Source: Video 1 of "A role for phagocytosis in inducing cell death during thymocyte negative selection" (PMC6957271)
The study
The authors overlay labelled thymocytes onto living mouse thymic slices, where self-reactive cells undergo negative selection, and test what thymic phagocytes do in that process.

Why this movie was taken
It is an example from the tissue-restricted antigen model. OT-I thymocytes, whose T cell receptor recognises ovalbumin, were depleted of mature CD8 single positives, double labelled, and overlaid on a LysMGFP RIPmOVA slice, in which a subset of medullary epithelial cells makes ovalbumin. Red: SNARF, a cytosolic thymocyte dye lost when membrane integrity fails. Blue: Hoechst, a nuclear thymocyte dye whose signal increases with apoptosis-associated chromatin changes. Green: GFP in LysM-expressing phagocytes (some macrophages and dendritic cells). The paper does not explain the yellow-white speckled signal. Single 3D two-photon view, 9.5 h after thymocyte addition; the methods give one volume every 30 s for 30 min. No clock is visible in the frames supplied. Scale bar 10 µm.

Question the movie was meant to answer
How do OT-I thymocytes and GFP-expressing cells interact over time, and does any thymocyte show dye changes that indicate death, and if so when and where?

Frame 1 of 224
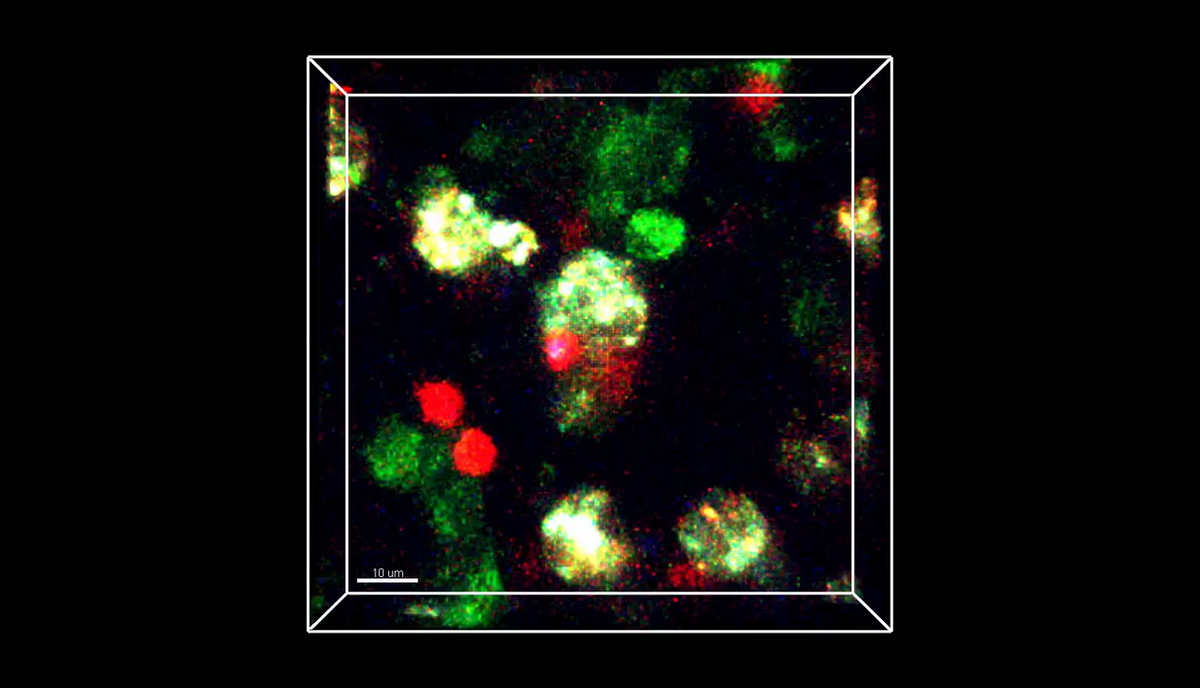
In the thymic medulla, developing T cells test their receptors against self-peptides, and those that bind too strongly are normally deleted by apoptosis. Here a subset of medullary epithelial cells makes ovalbumin, so OT-I thymocytes meet their antigen as a tissue-restricted self-protein, either on those cells or on dendritic cells that have acquired it. Phagocytes clear dying thymocytes, and the experiment asks whether they also take part earlier, while a thymocyte is still alive. SNARF retention reports an intact membrane; a rise in Hoechst reports chromatin change.

At this point several thymocytes, about 6–7 µm across, are intact. Two strongly SNARF-positive ones sit side by side against a GFP-expressing phagocyte, with little visible Hoechst. A third lies against, or partly within, a much larger speckled cell at the centre; the projection cannot separate contact from engulfment. This thymocyte keeps its SNARF but has a concentrated Hoechst patch, so its membrane is probably intact, and whether its chromatin is already changing needs later frames. The large speckled cells are probably macrophages loaded with autofluorescent lysosomal material or earlier meals, though the signal's source is unexplained. Weaker SNARF beside the central thymocyte could be a deeper cell or ingested remains.

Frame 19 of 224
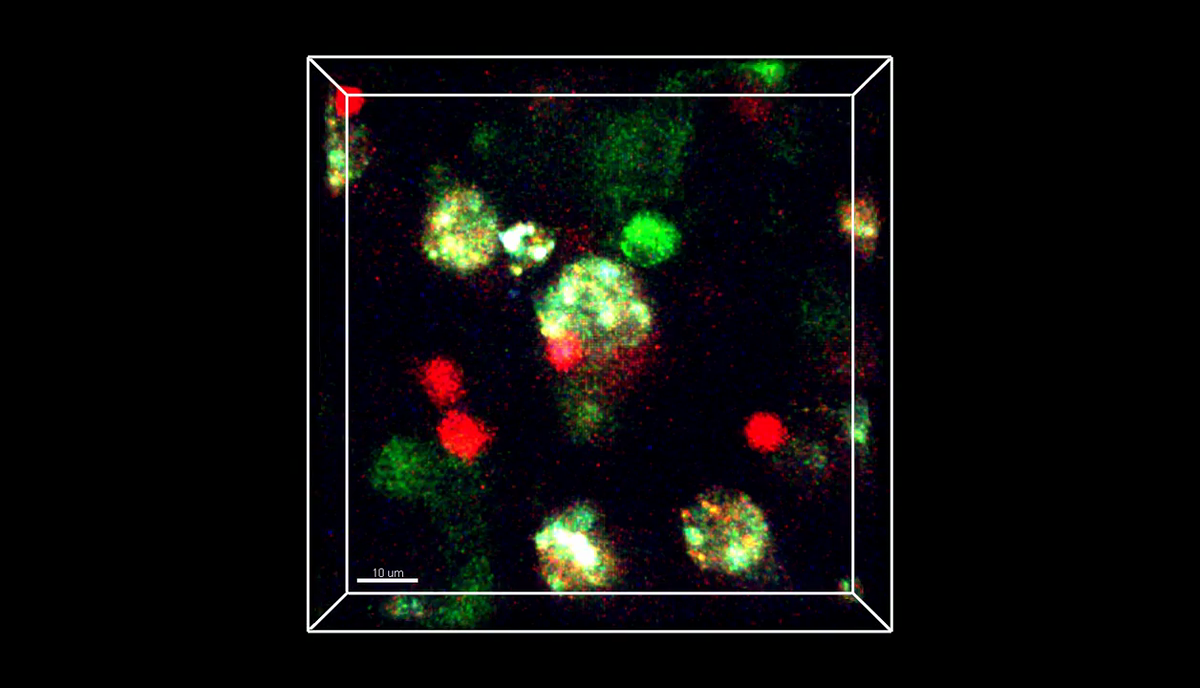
The thymocytes now divide into scanning cells and one that is held. The pair beside the GFP-expressing phagocyte separates within the first few frames and comes together again by the end. The lower cell shifts, then loses its round outline and puts out small protrusions, so these are motile cells making brief contacts rather than a fixed pair. Another strongly SNARF-positive thymocyte appears next to a dim speckled cell and travels about 10 µm away over the later frames, the behaviour expected of a living cell sampling antigen without being arrested.

The central thymocyte, by contrast, stays against the large speckled phagocyte throughout. Adhesion after antigen recognition, capture by the phagocyte, or both could hold it there. It keeps its SNARF, so its membrane is still intact. Its Hoechst patch is probably its own nucleus rather than bleed-through from the phagocyte's granules, because it carries more Hoechst for its GFP-channel signal than the granules do, while the scanning thymocytes show almost none. The patch roughly halves by the end instead of building up, so progressive chromatin condensation is not shown; a turning nucleus or a small shift in depth could explain the drop. No thymocyte visibly dies in this interval.

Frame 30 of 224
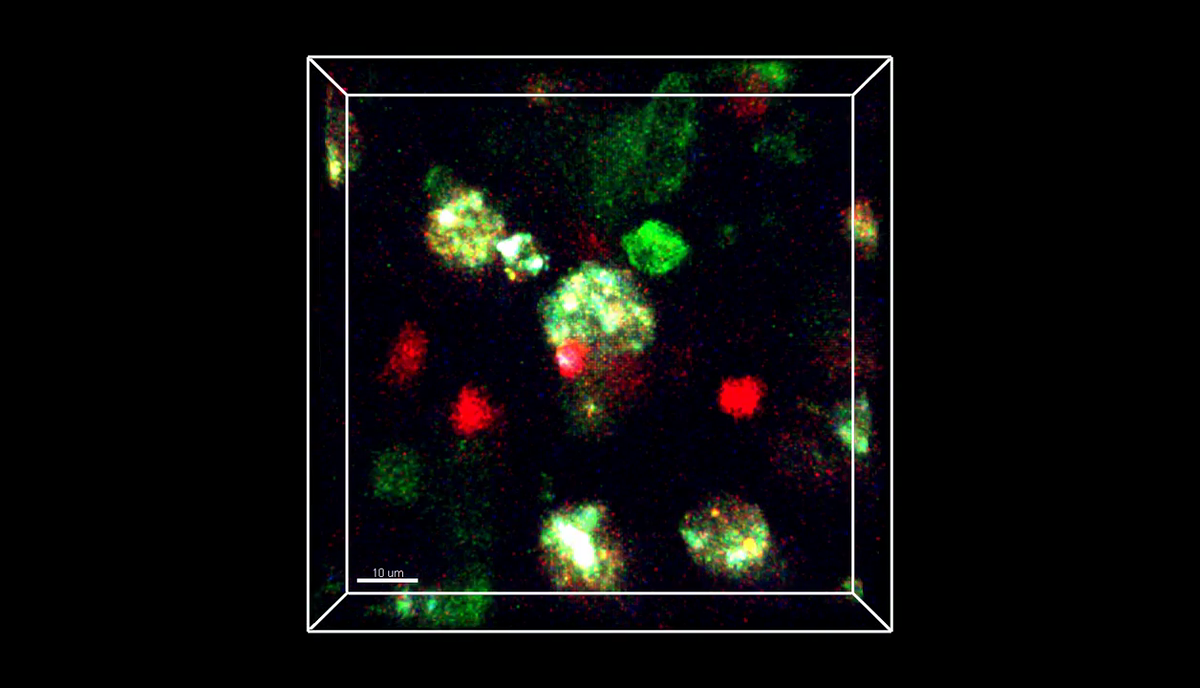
The scanning thymocytes keep moving while the central one stays held. The pair separates again: one cell moves about 7 µm away, and its partner pulls back from the GFP-expressing phagocyte. The thymocyte near the dim speckled cell covers a similar distance, at roughly 5 µm/min, consistent with active migration. The outermost cell of the pair lengthens and its SNARF dims, but without a Hoechst rise this is more likely movement in depth than membrane failure.

The central thymocyte shifts only slightly, along with its phagocyte, so the attachment persists. Its Hoechst patch returns by frame 23 and remains, while strong SNARF around it shows the membrane still holds. The patch turns nearly white by frame 30, so phagocyte granules probably overlap part of it, but it still holds more Hoechst than they would give. The thymocyte's nucleus is therefore brighter than those of its scanning neighbours, and early chromatin change is possible. Because the patch has already faded once, death is not yet shown. The compact, strongly GFP-positive cell beside this phagocyte becomes more angular, so it is probably alive and motile.

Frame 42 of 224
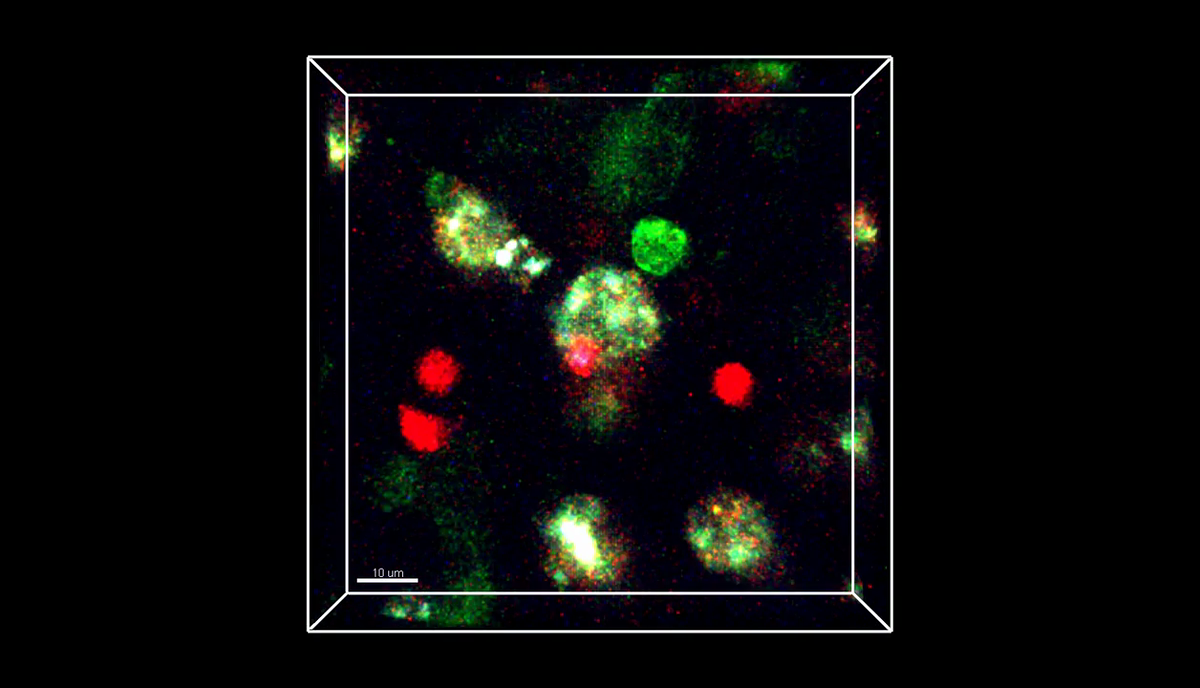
The held thymocyte still shows no progress toward death. It stays on the speckled phagocyte, moving with it by only 1–2 µm, and keeps strong SNARF, so its membrane is intact. Its Hoechst patch almost vanishes at frame 34, then returns by frame 38 with little GFP-channel signal, which marks it as the thymocyte's own nucleus rather than an overlapping granule. Apoptotic condensation would be expected to build and persist, so this fluctuation fits a turning nucleus or small shifts in depth better. Contact with a phagocyte, even sustained, has not yet brought visible death.

The scanning pair meets again around frame 38 and parts by the end, the lower cell having moved about 8 µm and become wedge-shaped, as a crawling cell would. Its partner regains bright SNARF and rounds up, which supports the earlier view that its dimming reflected depth rather than dye loss. The lone thymocyte on the other side rounds up and moves only about 2 µm; with no clear phagocyte contact, it is probably pausing rather than arrested by antigen.

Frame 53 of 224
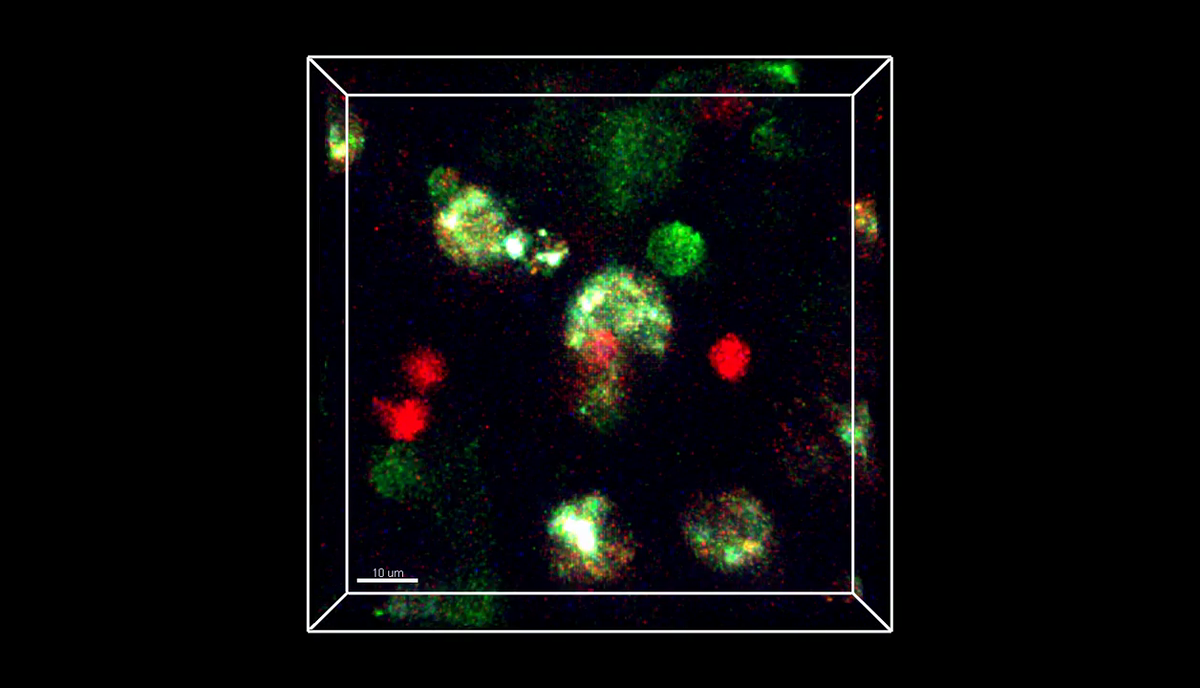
The held thymocyte may be starting to change, but death is not yet shown. It stays on the speckled phagocyte and keeps strong SNARF with a bright Hoechst patch through frame 51. By frame 53 the patch has gone and SNARF is dimmer and more diffuse. The phagocyte now curves around it, and the thymocyte sits slightly deeper in that hollow, so engulfment or a tighter grip is possible. Early membrane leakage would also dim SNARF, but Hoechst falls with it instead of rising, and one scanning cell dims at the same time. A shift in depth, perhaps as the cell sinks into the phagocyte, therefore explains the change at least as well. Persistence of the loss will tell them apart.

The scanning cells remain motile. The lower cell of the pair stretches toward a GFP-expressing phagocyte, appears to touch it at frame 46, then shortens without arresting. The lone thymocyte lengthens and moves about 4 µm, supporting the view that it had only paused.

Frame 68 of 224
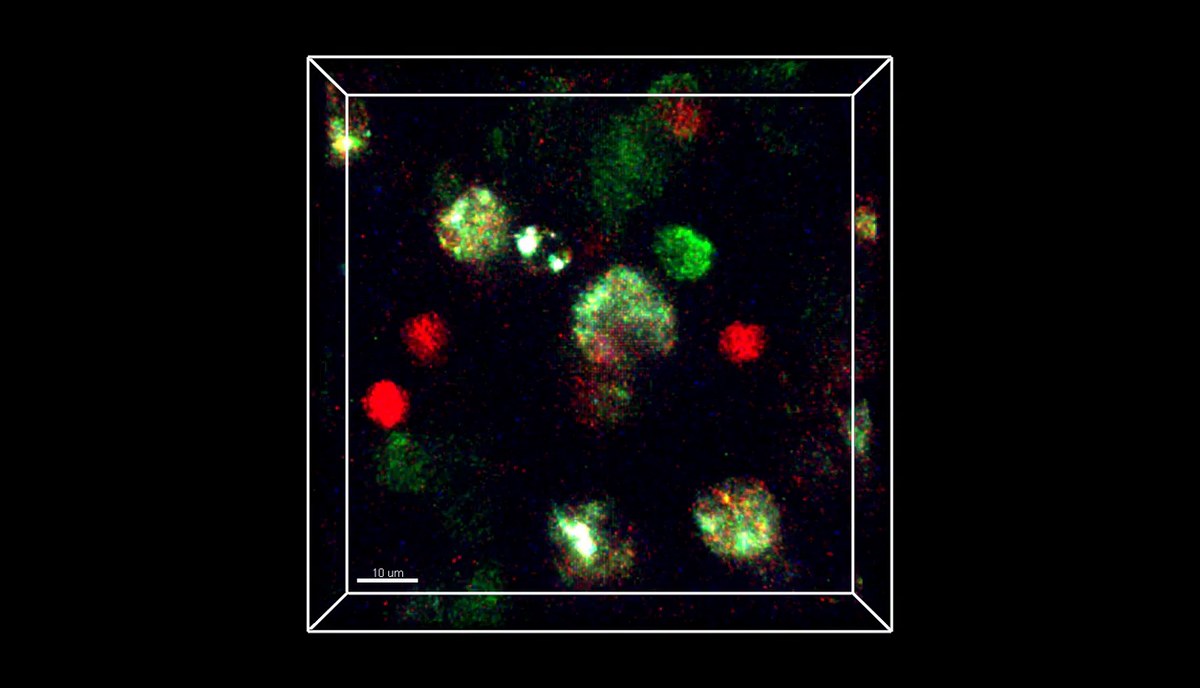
The held thymocyte now gives the first credible sign of death. It stays in the phagocyte's hollow, and its SNARF recovers only briefly and partly at frame 57 while the SNARF-positive body goes on shrinking. Through frame 65 it remains a compact, pinkish body; by frame 68 its SNARF has fallen by about a third more and only a faint trace stands out from the phagocyte. A failing membrane could release cytosolic dye this quickly, and here it would happen against, or inside, the phagocyte. The Hoechst patch has not returned, however, so movement in depth or the phagocyte closing over the cell remains possible. The speckled phagocytes fade steadily across the slice, probably by bleaching, which cannot account for so abrupt a drop in one thymocyte. Persistent loss would favour death.

The scanning pair separates to about 13 µm between centres. The lower cell retracts its protrusions and rounds up with bright SNARF, so dye is not failing across the slice. A dimmer, probably deeper thymocyte travels about 7 µm to lie beside a GFP-expressing cell, probably a new contact.

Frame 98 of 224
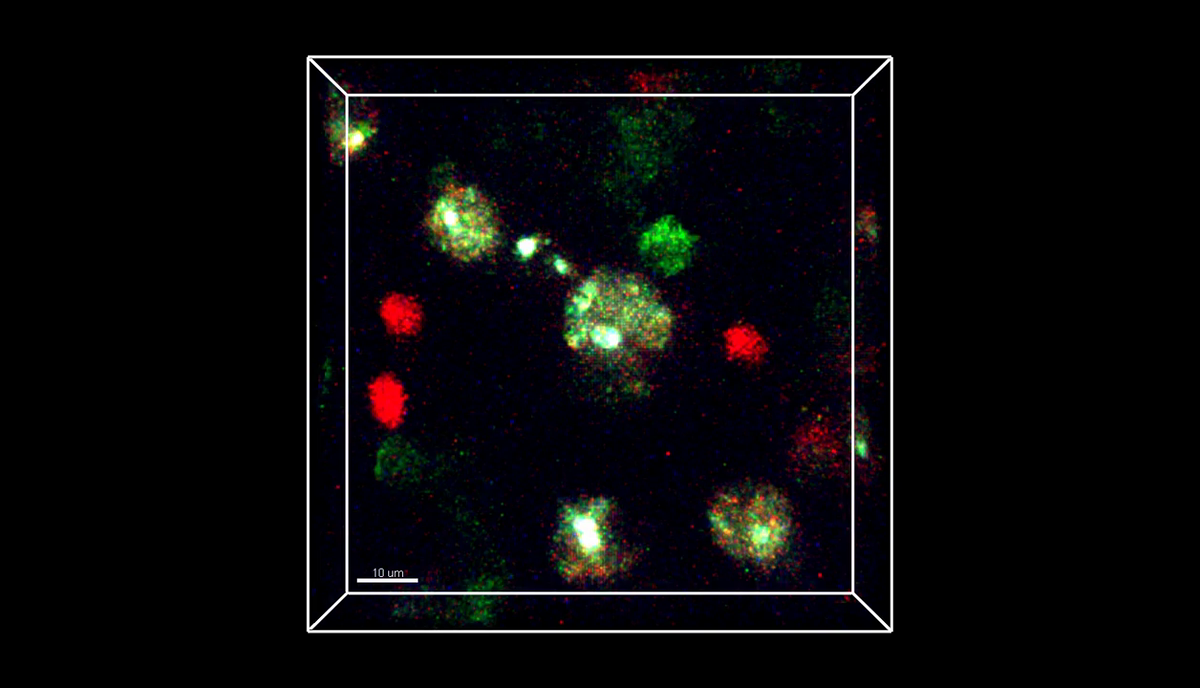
The held thymocyte has probably died on, or inside, the speckled phagocyte. Its SNARF keeps draining and is almost gone by frames 79–87, about three minutes after the drop began, while scanning thymocytes stay bright, as expected if this cell's membrane has failed. Over the same period a compact body appears in its place: faint at frames 75–83, it brightens abruptly in the Hoechst channel between frames 87 and 90 and stays bright. The small brightening at frame 75 belongs mainly to this body, so SNARF does not recover. Falling SNARF with rising Hoechst signal is the accepted mark of thymocyte death in such slices (PMC3660248). A simple shift in depth would have restored both dyes, but only the Hoechst-channel signal comes back. The body also shines in the GFP and SNARF channels, like the phagocyte's granules and the nearby bright fragments, so a granule moving into view is less likely but not excluded. Engulfment before or after dye loss cannot be separated here.

Elsewhere, contacts stay brief. The dim thymocyte beside a GFP-expressing cell moves away, so that meeting did not arrest it. One cell of the scanning pair travels 5 µm or so outward and returns elongated; its partner brightens again, consistent with living cells changing depth.

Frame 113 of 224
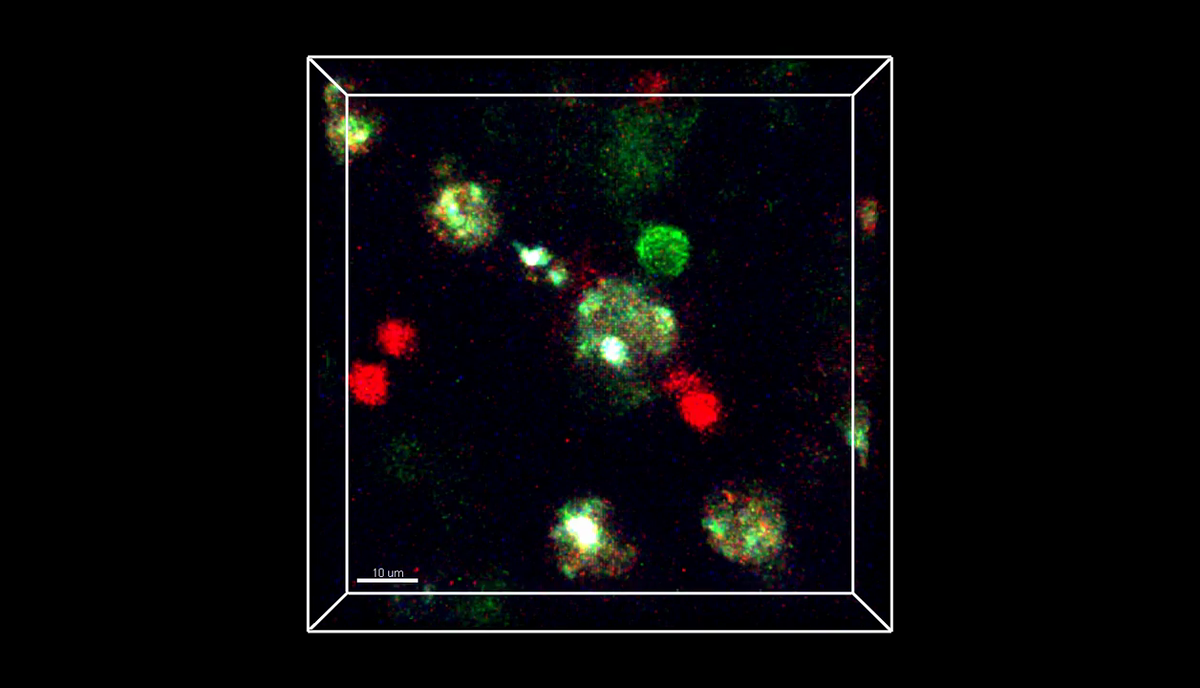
The SNARF loss at the held thymocyte's position now looks lasting: the hollow stays without strong SNARF throughout, while neighbouring thymocytes remain bright. This strengthens the case that its membrane failed on, or inside, the phagocyte. The compact near-white body, about 4 µm across, persists with a strong Hoechst-channel signal and shifts 2 µm or so along with the phagocyte, so it is probably attached or internal. That fits a condensed corpse nucleus. Because the body is bright in all channels, with a hue close to that of the granules, how much of its signal is Hoechst remains uncertain.

The lone scanning thymocyte travels about 13 µm and reaches the area beside the same phagocyte. Dimmer SNARF now bridges much of the gap between them; this could be its trailing end or a second, deeper thymocyte. Either way, the phagocyte may be gaining a new contact, and whether it holds needs later frames. The scanning pair closes to about 9 µm, still motile. The compact GFP-positive cell rounds up but keeps its GFP, giving no sign of death.

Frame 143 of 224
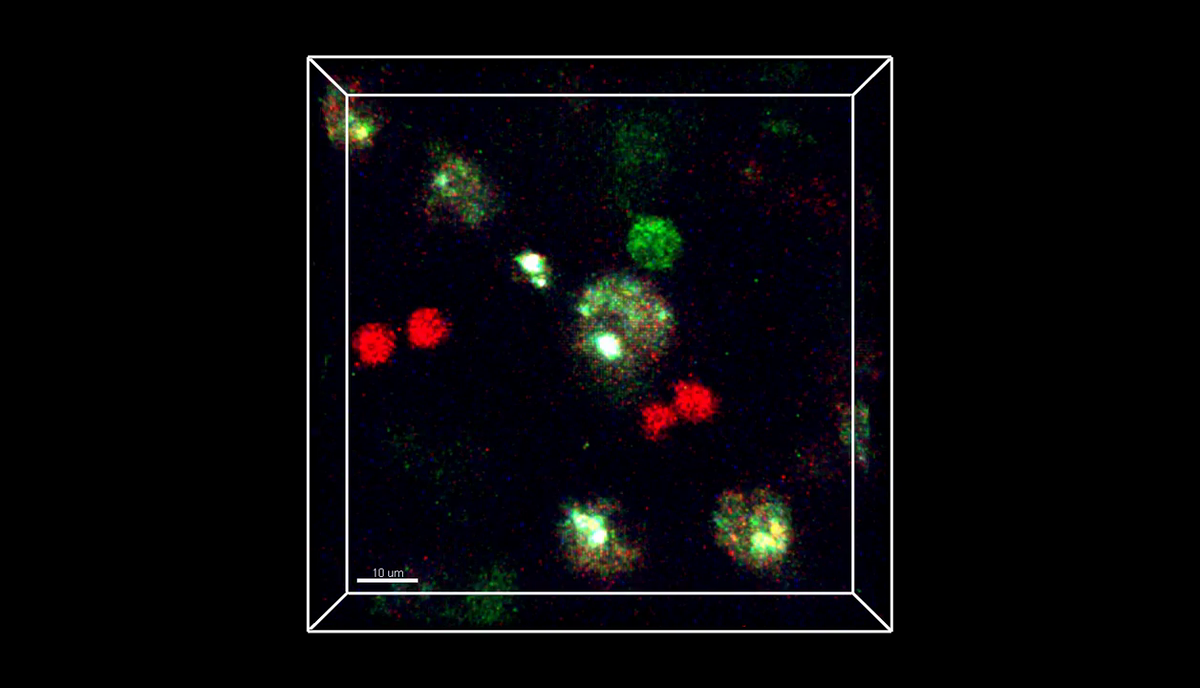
The central phagocyte still holds what is probably a corpse. Strong SNARF has not returned to its hollow, while neighbouring thymocytes stay bright, so lasting membrane failure remains the best explanation. The compact near-white body stays in place, shifting only about 1 µm with the phagocyte. It neither breaks up nor becomes more Hoechst-rich relative to its other channels, so digestion and further chromatin condensation are not shown, and an autofluorescent granule is still possible.

The dimmer SNARF reported beside this phagocyte proves to be a second thymocyte, not a trailing end: it separates from the brighter cell by frame 118, lying close to the phagocyte's edge. The two then converge, overlap by frame 138 and sit side by side at frame 143, clear of the phagocyte's main body. No new capture has followed.

The scanning pair likewise comes into contact from about frame 117, overlaps around frames 132–139 and parts to about 9 µm by frame 143, a meeting of roughly three minutes. Both cells keep SNARF, so nearness to a phagocyte or to each other does not by itself bring visible death.

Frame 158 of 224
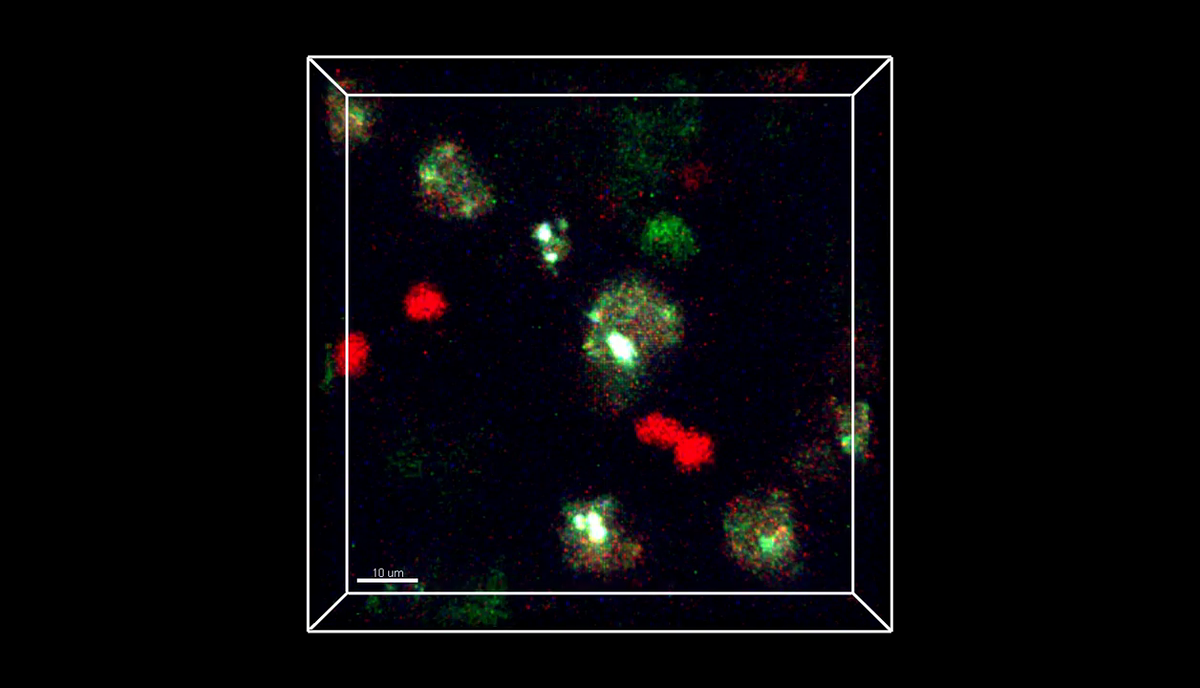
The central phagocyte keeps its probable corpse, and the death remains uncertain mainly in its Hoechst evidence. SNARF still has not returned to the hollow, about 70 frames (nine minutes) after it was lost, while free thymocytes stay bright, so lasting membrane failure remains the best reading. The near-white body brightens in all channels, its bright area growing by about half, even though the phagocyte around it is fading. It is roughly round at first and becomes an oval about 6 µm long by frame 155. It could be condensing further, moving nearer the surface or gathering lysosomal material, and it could be turning or being squeezed inside a phagosome, but it does not fragment. The detached cluster nearby carries the same all-channel signal and opens into several granules, which weakens this signal as a marker of a dying nucleus.

The two thymocytes near this phagocyte part, overlap and rejoin, changing shape as they do, yet neither is captured. The scanning pair separates to about 14 µm. A dim SNARF-positive cell, probably deeper, nears the compact GFP-positive cell without touching it; that cell loses its round outline and dims by frame 158, probably by moving in depth.

